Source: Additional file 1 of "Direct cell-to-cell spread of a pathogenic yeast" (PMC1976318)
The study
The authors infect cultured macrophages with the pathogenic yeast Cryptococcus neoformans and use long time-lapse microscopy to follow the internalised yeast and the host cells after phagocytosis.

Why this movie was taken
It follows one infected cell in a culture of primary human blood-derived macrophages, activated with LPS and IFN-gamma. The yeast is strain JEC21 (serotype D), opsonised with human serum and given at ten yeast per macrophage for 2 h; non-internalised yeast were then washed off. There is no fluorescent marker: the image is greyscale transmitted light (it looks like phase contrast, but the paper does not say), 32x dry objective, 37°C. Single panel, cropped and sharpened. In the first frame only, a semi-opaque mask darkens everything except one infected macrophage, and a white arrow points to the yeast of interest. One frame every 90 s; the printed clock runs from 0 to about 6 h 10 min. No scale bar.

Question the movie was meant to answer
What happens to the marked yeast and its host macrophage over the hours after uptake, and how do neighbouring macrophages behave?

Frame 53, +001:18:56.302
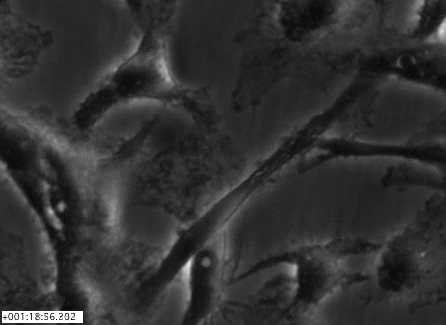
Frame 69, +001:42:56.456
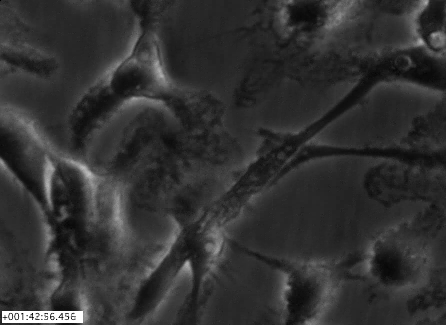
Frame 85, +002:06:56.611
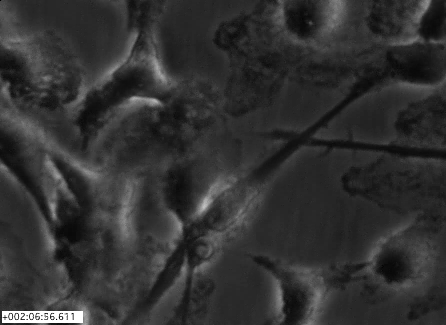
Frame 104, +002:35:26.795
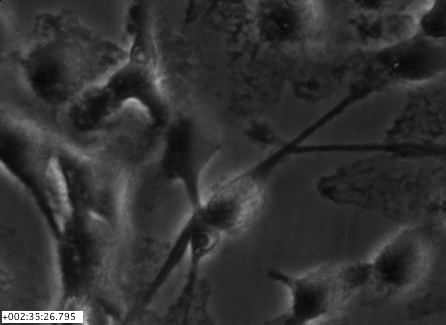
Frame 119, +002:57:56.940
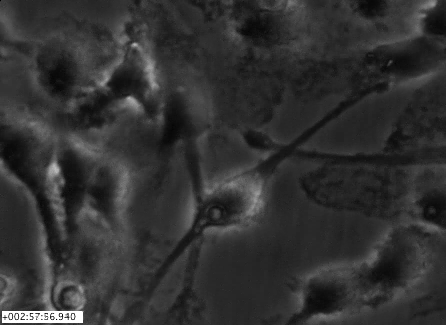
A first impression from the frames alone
The recipient brings its cell body to the junction before the yeast crosses. Seen: the branched cell is a thin spindle at the junction. Its vacuolated middle then gathers into a compact body right beside the yeast (frames 92-99), and the yeast crosses 10-20 frames later. The yeast had already reached the junction area around frame 69 and only moved back and forth there. Inference: the step that sets the timing may lie in the recipient, for example a contractile, phagocytically competent cell body arriving at the contact, and not only in a donor pushing the yeast out.

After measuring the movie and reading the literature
Recipient cell bunches up before taking the yeast
In one of one human transfer filmed, the receiving cell gathers into a compact body beside the yeast before taking it, but the infected cell crawls away underneath at the same time and two nearby cells also round up without any transfer, so the film cannot say what sets the timing.

A yeast inside one human macrophage passes into a second one. The first reader noticed that the receiving cell gathers into a compact body beside the yeast before it crosses, and asked whether the receiver sets the timing. The timing claim cannot be tested here: there is one event per movie, with no membrane markers and no inhibition of one partner.

The shape change is real in 1 of 1 human event. The receiver is a thin spindle at frames 53-66, its middle swells from about 76-80, and by 92-106 there is a dark body with a bright halo next to the yeast. The dark patch grows at 5 of 5 thresholds and the halo roughly triples, although the onset is noisy. The body condenses beside the junction and does not arrive from afar. The yeast stalls for about 50 minutes, then moves 31 px into the receiver by frame 116.

The reader missed that the infected cell meanwhile passes beneath the receiver. Its dark body leaves the lower side, emerges at the upper left from about frame 68 and moves steadily away. The yeast lags in its tail, which is pulled through after the transfer. Donor departure, stall and swelling overlap, so one event cannot order cause and effect.

Two results weaken any single cause. Two of two neighbours inspected also round up, with dark centres and halos, without visible transfer, so part of the change may be general. And the J774 movie repeats neither order: its receiver is spread flat until about frame 77 and contracts as the yeast crosses, about 79-86, while its donor does not crawl beneath. Compaction well ahead of crossing is therefore 1 of 2 events, and donor passage is 1 of 2.

The paper states that the donor moves underneath, pictures the thin-to-compact change in Figure 1 and says both cells move actively beforehand, but does not discuss compaction. The nearest paper, PMC1988836, already describes uninfected cells approaching and acquiring yeast, with actin from both cells around it; later work treats transfer as exit followed by uptake. An active recipient is a known idea. What is left as new is local compaction beside a stalled yeast, seen once.

My reading, for this event only, is that donor passage with a lagging yeast contributed to the timing (about 0.5), the recipient's uptake completed it, and some of the rounding may be coincidental. Mechanism is inferred throughout.

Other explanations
(a) Recipient compaction sets the timing. FOR: it precedes crossing by 10-20 frames in 1 of 1 human event, and in S2 recipient contraction coincides with crossing, which I first described too unfavourably. Alvarez and Casadevall report uninfected cells approaching and acquiring yeast. AGAINST: the dark body is near full size by about frame 96 and crossing waits another 10-15 frames; not well ahead in S2. About 0.2.
(b) General rounding that happens to coincide. FOR: 2 of 2 lower-right neighbours shorten their processes and form dark compact centres with halos between frames 44 and 160, by eye, with no transfer visible in them; the recipient itself goes on rounding after transfer. AGAINST: the recipient condenses right beside the junction as the donor passes; the neighbours' timing differs. My texture-area measure did not resolve rounding. About 0.45 as a contributor, raised from 0.35.
(c) The donor underneath lifts and bunches the recipient. FOR: swelling (76-80) follows emergence of the donor body (about 68). AGAINST: the halo and body persist after the donor detaches. About 0.25 as a contributor.
(d) The compact body is donor cytoplasm. AGAINST: the donor body is followed separately and the compact body stays with the recipient's arms. Under 0.05.
(e) Focus or drift artefact: under 0.03.
These are contributors that can coexist, so they need not sum to one.

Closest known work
Nearest: PMC1988836 (Alvarez and Casadevall 2007; opened, passages read). Same: uninfected macrophages approach or project toward the infected cell and acquire yeast; blocked by cytochalasin D; actin from both cells surrounds the yeast. Differs: murine cells, projections and fusion; the passages read do not describe body compaction or its timing. Left as new: only local compaction of the recipient beside a stalled yeast, in one event.
PMC9302974 (2022; opened, passages read): transfer as exit from the donor followed by phagocytosis by the neighbour, so recipient uptake is already proposed; it argues that a stressful phagolysosome is the trigger. No shape measurements in the passages read.
PMC6746390 (2019; opened, passages read): live donor and recipient, tethering and altered motility around transfer; neutrophil to macrophage, conidia.
PMC1976318: the source, opened.
PMC4786427: abstract opening only; bacteria pass between macrophages by trogocytosis. The 2019 J Immunol dragotcytosis paper was seen only as a citation, not read.

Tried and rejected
Perpendicular-width measure of the recipient: too noisy. Automatic donor tracking before frame 86 picked up an unrelated neighbour (and some rows of 22); only the kymograph and the 86-118 edge are used. Neighbour texture area gave no clear trend and had no positive control, so it counts for nothing; replaced by inspection. My first report said S2 contraction came during or after transfer and was unfavourable; closer frames show it coincides with crossing. The S2 dark-area box is cropped and merges neighbours, so S2 is by eye. The circle score was used only within 5 px of hand-placed yeast points. Searches found nothing on recipient compaction, but covered titles and abstracts only.

